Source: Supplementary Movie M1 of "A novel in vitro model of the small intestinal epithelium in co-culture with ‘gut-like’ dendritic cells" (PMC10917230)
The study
The authors grow dendritic cells (DCs) from mouse bone marrow and culture them with mouse small intestinal organoids (enteroids), to study how DCs and the intestinal epithelium affect each other.

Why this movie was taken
It is part of the live imaging of DC behaviour in the co-culture. The enteroid comes from ROSA mT/mG mice, whose cells carry a fluorescent membrane label (shown red here; purple in the paper's figures). DCs were stained with the dye CFSE before mixing (green to yellow here). They were made with Flt3L, then GM-CSF with retinoic acid ("gut-like" DCs) or GM-CSF alone; the file does not say which type is shown. DCs and enteroids are embedded together in Matrigel, with no stimulus added. Single panel; two-photon z-stacks every 2 min; the printed clock runs from 0 to 46 min. Scale bar 10 µm.

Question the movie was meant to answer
How do the DCs behave over time, in shape, movement and position relative to the enteroid epithelium?

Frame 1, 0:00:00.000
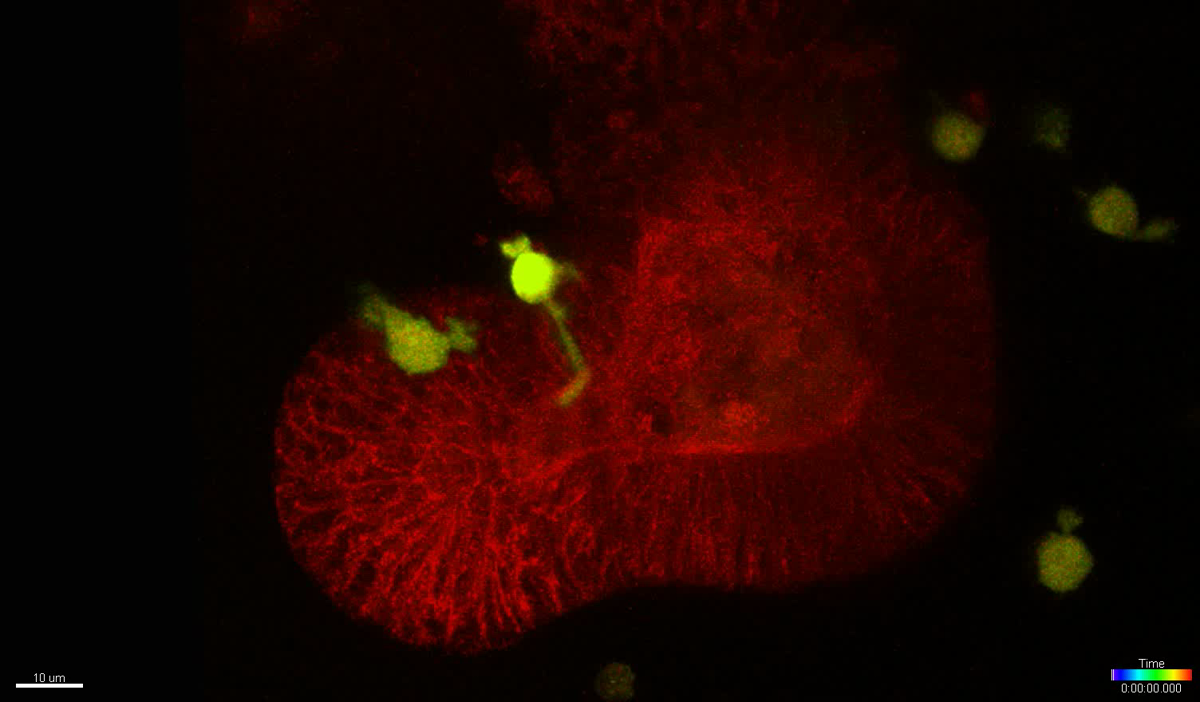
The enteroid is a closed, polarised epithelium. Its columnar cells turn their basal sides out to the Matrigel and their apical sides in to a lumen, so DCs added to the gel meet the basal side first, as lamina propria DCs do in the gut. The membrane label outlines tall lateral borders that converge inward in a rounded, probably crypt-like bud, while beside it a straight, bright band probably marks the apical surface along a wider lumen.

In the intestine, DCs survey tissue by extending and retracting actin-driven processes, and some mononuclear phagocytes reach between epithelial cells to sample the lumen. The movie tests how much of this surveying occurs here without added stimulus.

At the start, the DCs are already in different states. Several in the surrounding gel have compact bodies about 8 µm wide with few, short protrusions. Two lie at the bud's upper margin: one is irregular, with blunt extensions at opposite ends; the other, the most CFSE-rich, has a round body and a thin, bent process roughly 15 µm long overlapping the epithelium. That process may be probing between cells or running over the basal surface; the overlap in this view cannot show which. One frame also cannot tell whether contact with the epithelium prompted these shapes.

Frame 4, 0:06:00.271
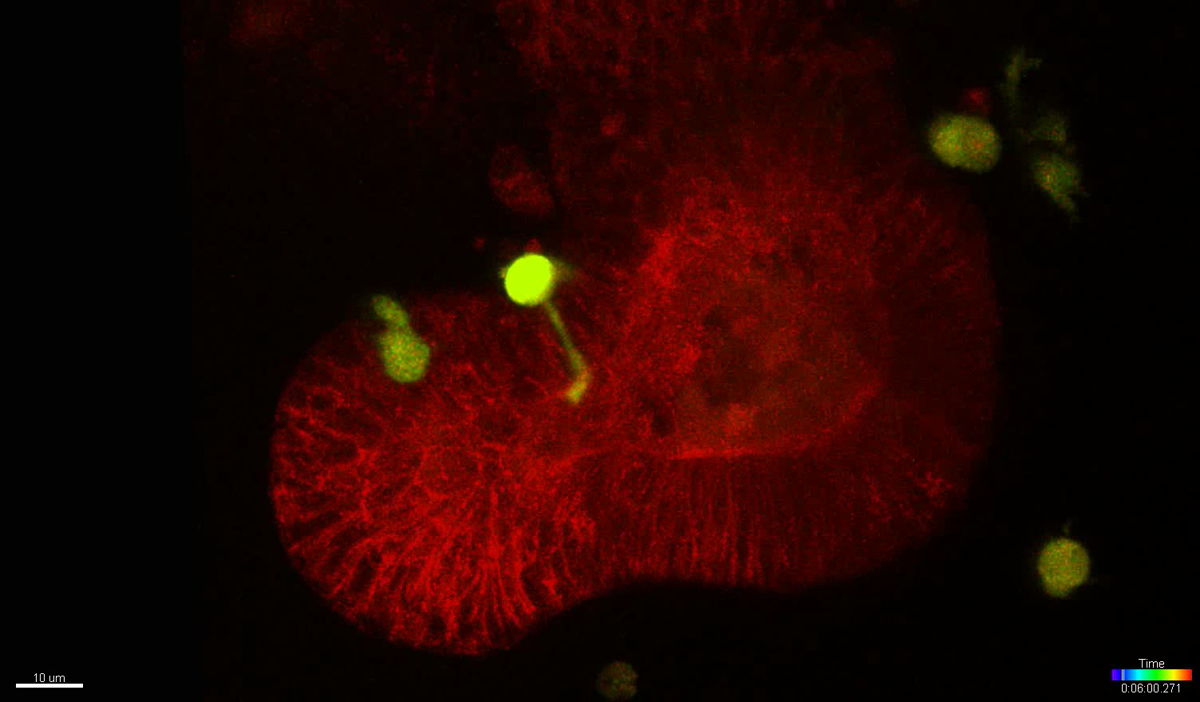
The DCs are remodelling their surfaces within minutes, and most do so without going anywhere. No stimulus was added, so this is probably their baseline, driven by local actin assembly and actomyosin retraction. Staying put may be surveillance, but the gel may also hold them: in a human gastric co-culture, Matrigel hindered DC migration to organoids [PMC8450338]. The irregular DC on the bud withdraws its inner extension within 2 min, then reshapes the outer one from a ragged veil into a compact lobe while its body shifts only about 2 µm. A DC in the gel loses one short protrusion, briefly makes another on a different side, and rounds up.

The CFSE-rich DC divides its behaviour: its small outer lobes largely disappear, but the long process persists. Its shaft stays under 2 µm wide while the tip shortens from about 6.5 to 5 µm, so adhesion or confinement probably stabilises it.

One gel DC migrates about 10 µm toward its neighbours and the enteroid, mostly after 2 min. Its thin tail trails, as in amoeboid movement, but one track cannot show chemotaxis. Beside the enteroid's far end, a second, brighter CFSE-positive body overlaps the resident DC from 4 min, on the epithelial side: probably two DCs in contact, though one two-lobed cell is possible. The bud's epithelium keeps its architecture.

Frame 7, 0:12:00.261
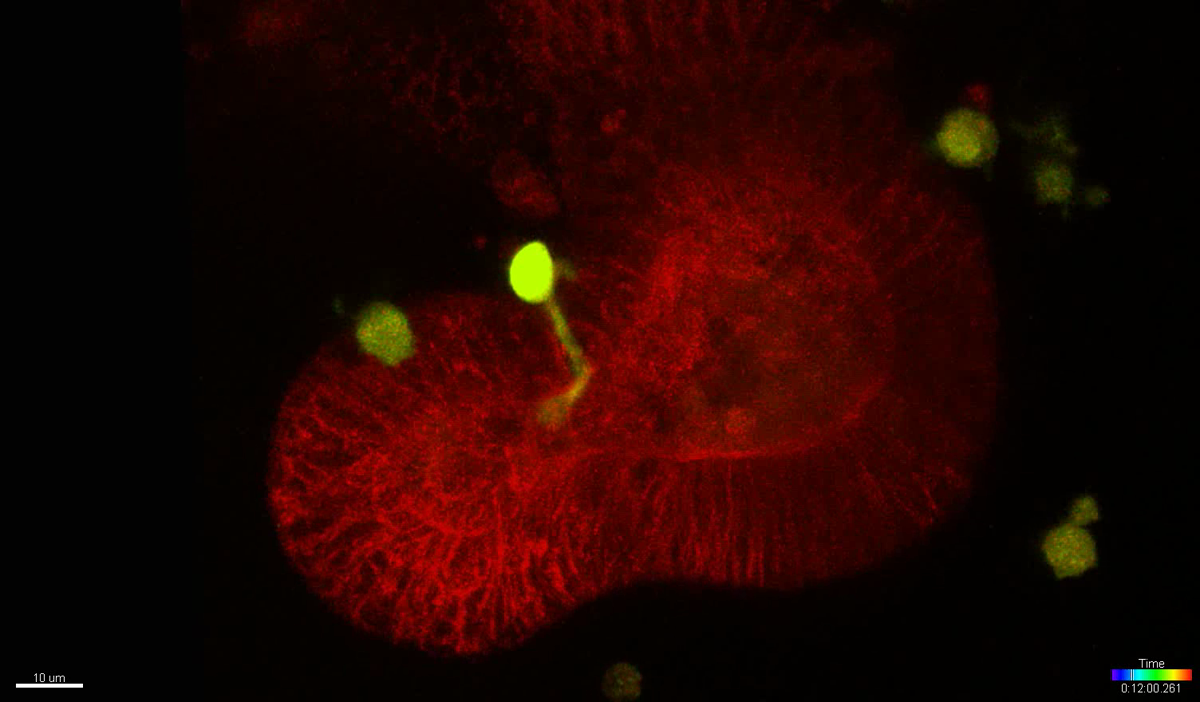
The DCs keep probing from near-fixed positions, and the CFSE-rich DC shows the division of labour within one process: a stable shaft carrying an active tip. Its body and the elbow of the process barely move. Beyond the elbow the tip first narrows, then between 8 and 10 min nearly doubles its reach, from about 6 to 11 µm, toward the bud's interior. It ends in a faint, veil-like swelling about 6 µm across that brightens and narrows by 12 min. Local actin growth probably drives this, while adhesion or a gap between cells holds the shaft. The sharper bend fits steering around epithelial cells, but does not prove entry between them.

The irregular DC swings its outer lobe sideways, absorbs it by 10 min, and ends about 4 µm nearer the bud's edge, so its protrusion probably preceded a small step. At the enteroid's far end the two apposed CFSE-positive bodies turn about each other without approaching the epithelium, and a thin spike about 4 µm long grows at 8 min and mostly withdraws by 12. The earlier migrant has stalled, suggesting intermittent motility. The bud's epithelium remains intact around the contacting DCs.

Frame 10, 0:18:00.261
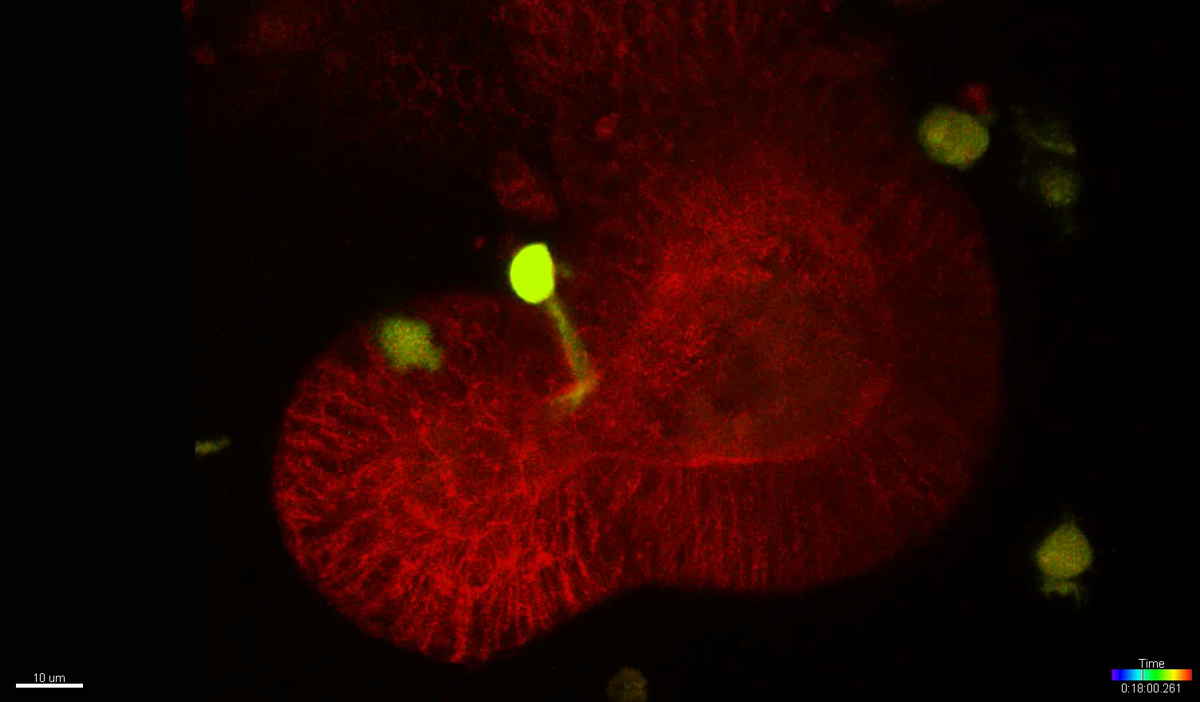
The DCs continue to explore and pull back, and the CFSE-rich DC shows that its advance into the bud was reversible. The tip swelling is gone by 14 min, returns faintly at 16 reaching about 10 µm past the elbow, and at 18 has shortened but is still visible. The body stays put, the shaft persists and the elbow shifts only about 2 µm. The tip is probably cycling between actin-driven extension and actomyosin retraction, though movement in depth could also dim it. This looks more like repeated probing than steady penetration.

The irregular DC first edges outward, then moves about 3–4 µm inward over the bud between 16 and 18 min, with blunt lobes toward its interior. It may be crawling over the basal surface.

A gel DC lengthens one protrusion, then retracts most of it by 18 min as a ragged one appears on the opposite side: its polarity flips without the body travelling. The two apposed bodies at the enteroid's far end stay side by side, about 10 µm across together, and shift nearly 2 µm toward the epithelium. From 14 min a further DC, its body outside the imaged area, intermittently extends a process to within about 7 µm of the bud's outer side. The epithelium keeps its architecture.

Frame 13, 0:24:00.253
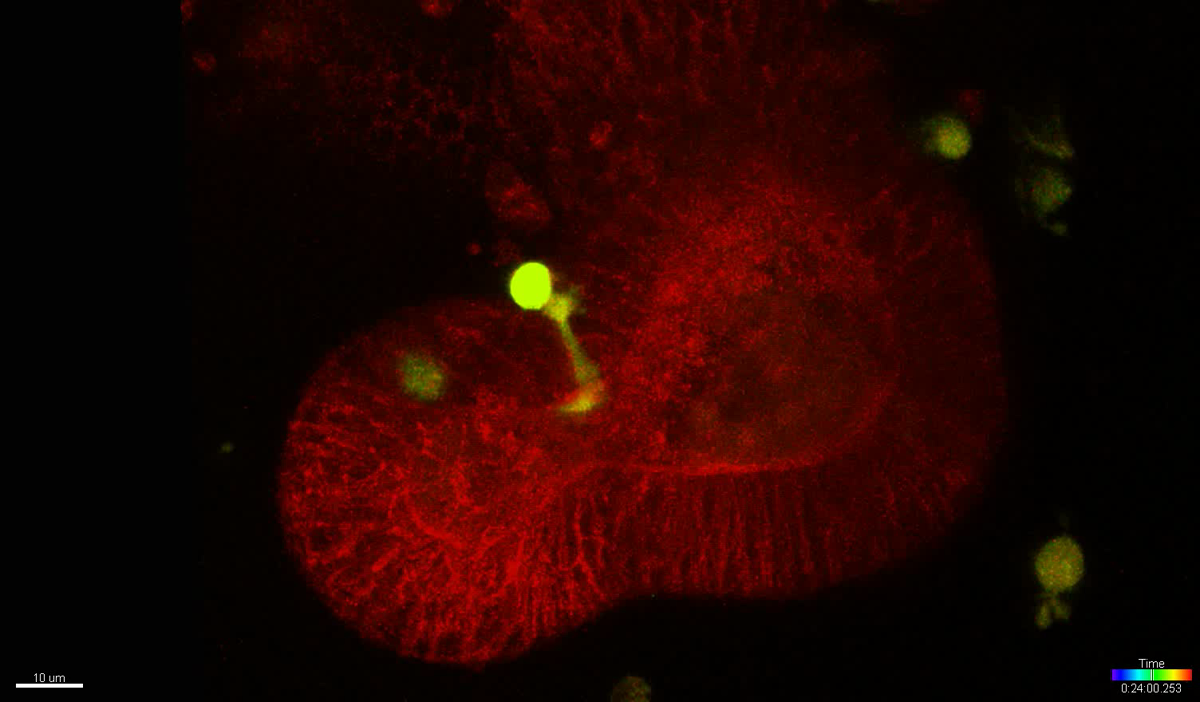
The CFSE-rich DC appears to be shifting cytoplasm from its body into the anchored process. A small spur at the process base at 20 min becomes a bulge about 4 µm across by 24, while the body rounds and shortens from about 9 to 7 µm and the CFSE signal in the process roughly doubles. The tip shrinks by 20 min, then re-extends and is broader and more CFSE-rich by 24. Actomyosin contraction behind a held front could drive this, perhaps as a prelude to moving the body, but the body has not followed, and the bulge could be a new protrusion.

The irregular DC loses its lobes by 20 min and glides about 4–5 µm further over the bud, so it can move without large visible lobes. It then dims and shrinks, probably by changing depth or drifting out of focus; entry into the epithelium is unproven.

The gel DC retracts its ragged protrusion, then regrows it as a lobed process on the same side, so its new polarity has lasted. At the enteroid's far end the dimmer of the two apposed bodies fades by 24 min, probably out of the section, leaving one bright body about 6 µm wide. Another DC begins to appear at the edge of the view, beside the enteroid, from 22 min.

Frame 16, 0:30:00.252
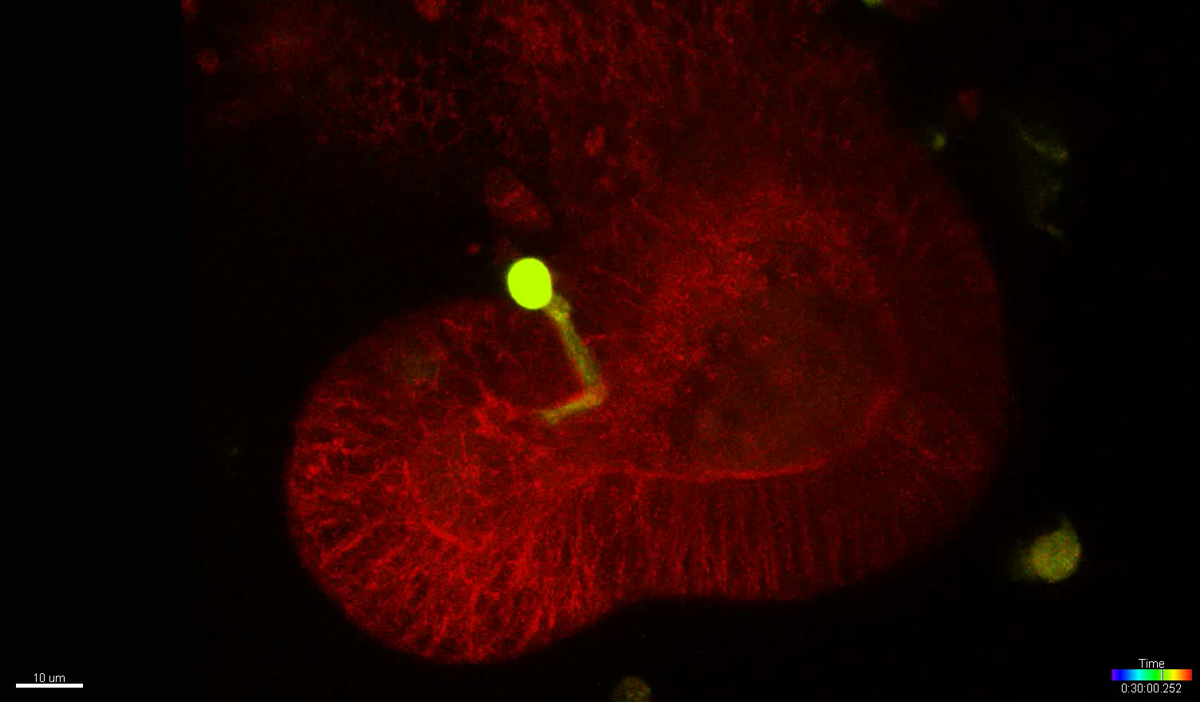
The CFSE-rich DC is pulling back and then re-extending its anchored process, and its body volume appears to change in the opposite sense. By 26 min the basal bulge and tip have shrunk while the body swells to about 9 µm long. By 28 min the bulge is back, the body is shorter and a thin, faint tip is lengthening. By 30 min the bulge has largely gone, the shaft is broader and the tip has grown from about 4 µm at 26 min to 10 µm. That only matches its reach at 10–12 min, but the tip is now a narrow, CFSE-rich rod rather than a faint veil. Actomyosin contraction probably drives cytoplasm between compartments while actin extends the tip. The body has not followed, which favours probing over imminent migration. Membrane label borders the tip, so it may follow an epithelial surface.

The gel DC's new polarity does not last: by 26 min its process lies on the opposite side, then retracts, leaving a blunt lobe toward the enteroid by 30.

The irregular DC and the far-end DC fade almost completely. Because other gel DCs dim too, focus drift is as likely as migration in depth.

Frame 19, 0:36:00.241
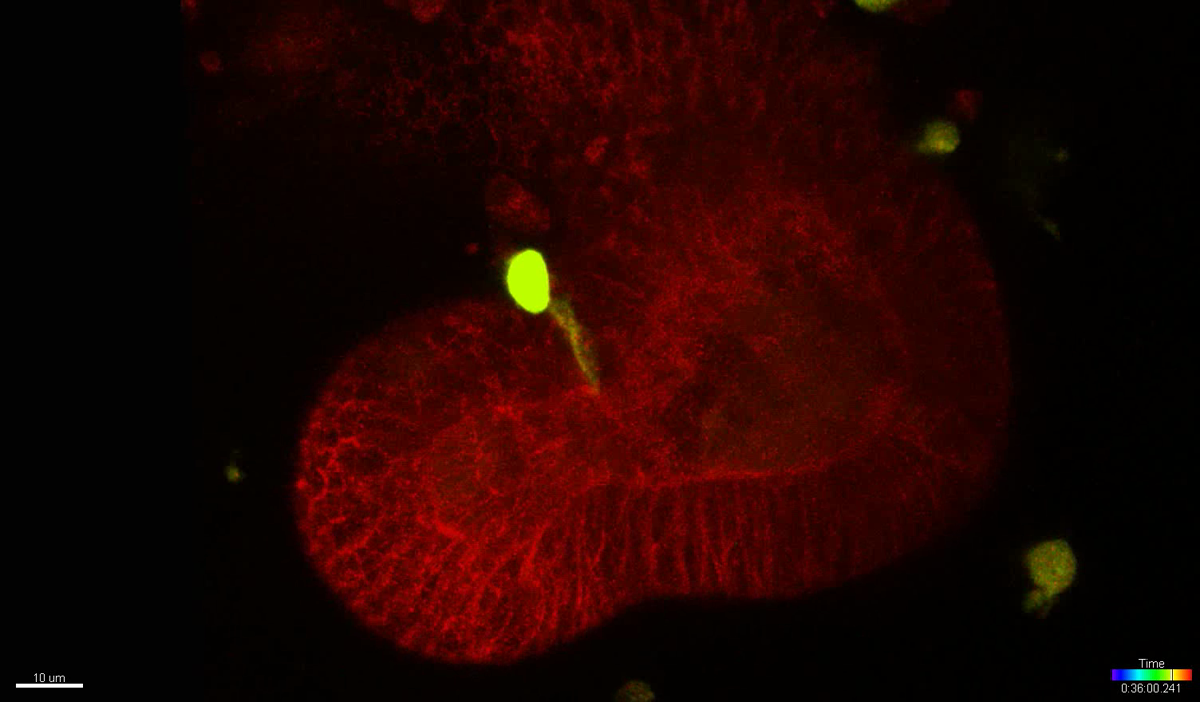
The CFSE-rich DC retracts its boldest probe but keeps the foothold behind it. By 32 min the roughly 10-µm tip has shrunk to a short stub past the elbow, and by 34 min only the shaft remains, ending at nearly the same site. Losing most of the tip within 2 min fits actomyosin retraction, while adhesion or confinement probably holds the shaft. Movement in depth remains possible, though the surrounding epithelial pattern changes little by 32 min. The body lengthens from about 8 to 10 µm as the tip goes, again suggesting returning cytoplasm. The shaft then tapers, with no new tip by 36 min.

The gel DC extends a process of about 6 µm by 32 min, rounds up by 34, then forms a ragged one on the opposite side by 36: it keeps resetting its polarity almost in place.

The far-end DC reappears near its old position, so its fading probably reflected depth or focus, not departure. The irregular DC stays lost to view, its fate unresolved. Polygonal cell outlines now show at the bud's outer edge, probably because the optical section has shifted.

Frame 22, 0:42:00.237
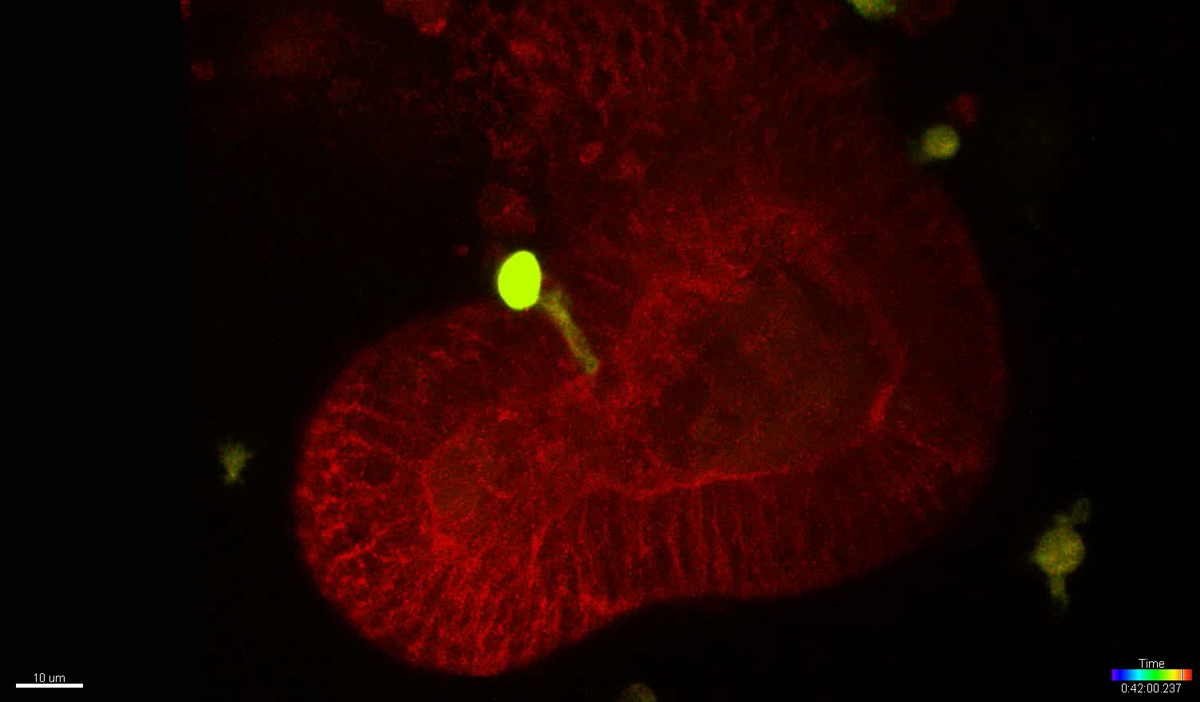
The CFSE-rich DC keeps its foothold but launches no new probe, so it is now holding and adjusting the shaft. By 38 min its base swells into a small bulge and the middle narrows. By 40 min the bulge has subsided and the tapered end has become blunt, with cytoplasm spread more evenly along it. The end finishes about 3 µm back, so the foothold yields slightly. Some apparent shortening could come from a changing section: polygonal cell outlines persist at the bud's outer edge, but a round lumen inside the bud is clearer. The DC's body eases only about 1 µm outward, so it is not following its process.

The gel DC swings its process sideways by 38 min, swaps it for one on the opposite side by 40, then holds processes at both ends by 42. Its competing fronts share one actin supply, and neither has won, probably explaining why its body shifts only 2–3 µm.

A DC beyond the bud disappears at 40 min and returns ragged at 42, probably through depth. The epithelium shows no visible disruption.

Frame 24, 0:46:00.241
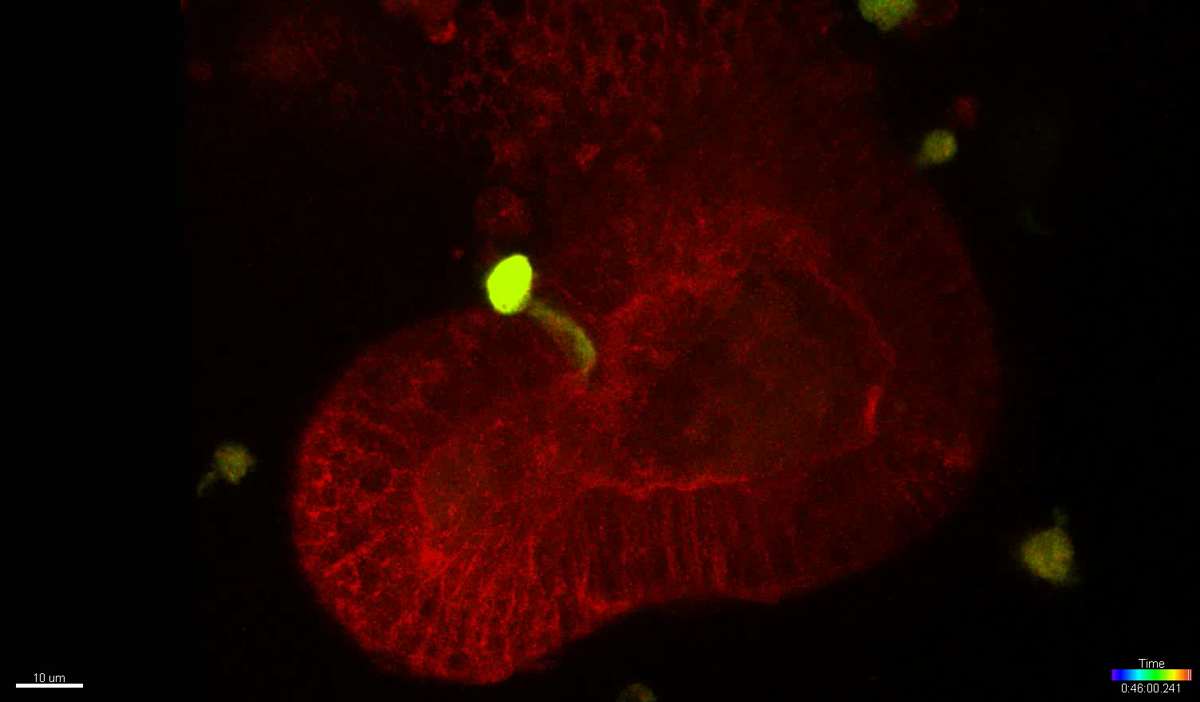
The CFSE-rich DC is reshaping its anchored process without refilling it, and may be starting another probe. By 44 min the shaft's middle has widened from about 2.3 to 2.8 µm, but by 46 it is back, and total CFSE signal in the process stays level, so cytoplasm is probably moving within the process rather than flowing in from the body. By 46 the shaft bows, restoring the elbow, and a faint, thin tip reaches about 3 µm past its blunt end, probably pushed by actin, though a changing section could contribute. The body again does not follow; it shifts about 1.5 µm the other way, at least partly with the surrounding scene.

The gel DC resolves its two-front contest by withdrawing both processes within 2 min, then becomes angular with a short spike by 46, gaining little ground. The DC beyond the bud rounds up, then extends a 4–5-µm process away from the epithelium, so probing is not always directed at it.

Over 46 min, these unstimulated DCs mostly survey in place, one with a lasting foothold at the bud. The epithelium shows no visible breach, and neither lumen sampling nor entry between cells is demonstrated.

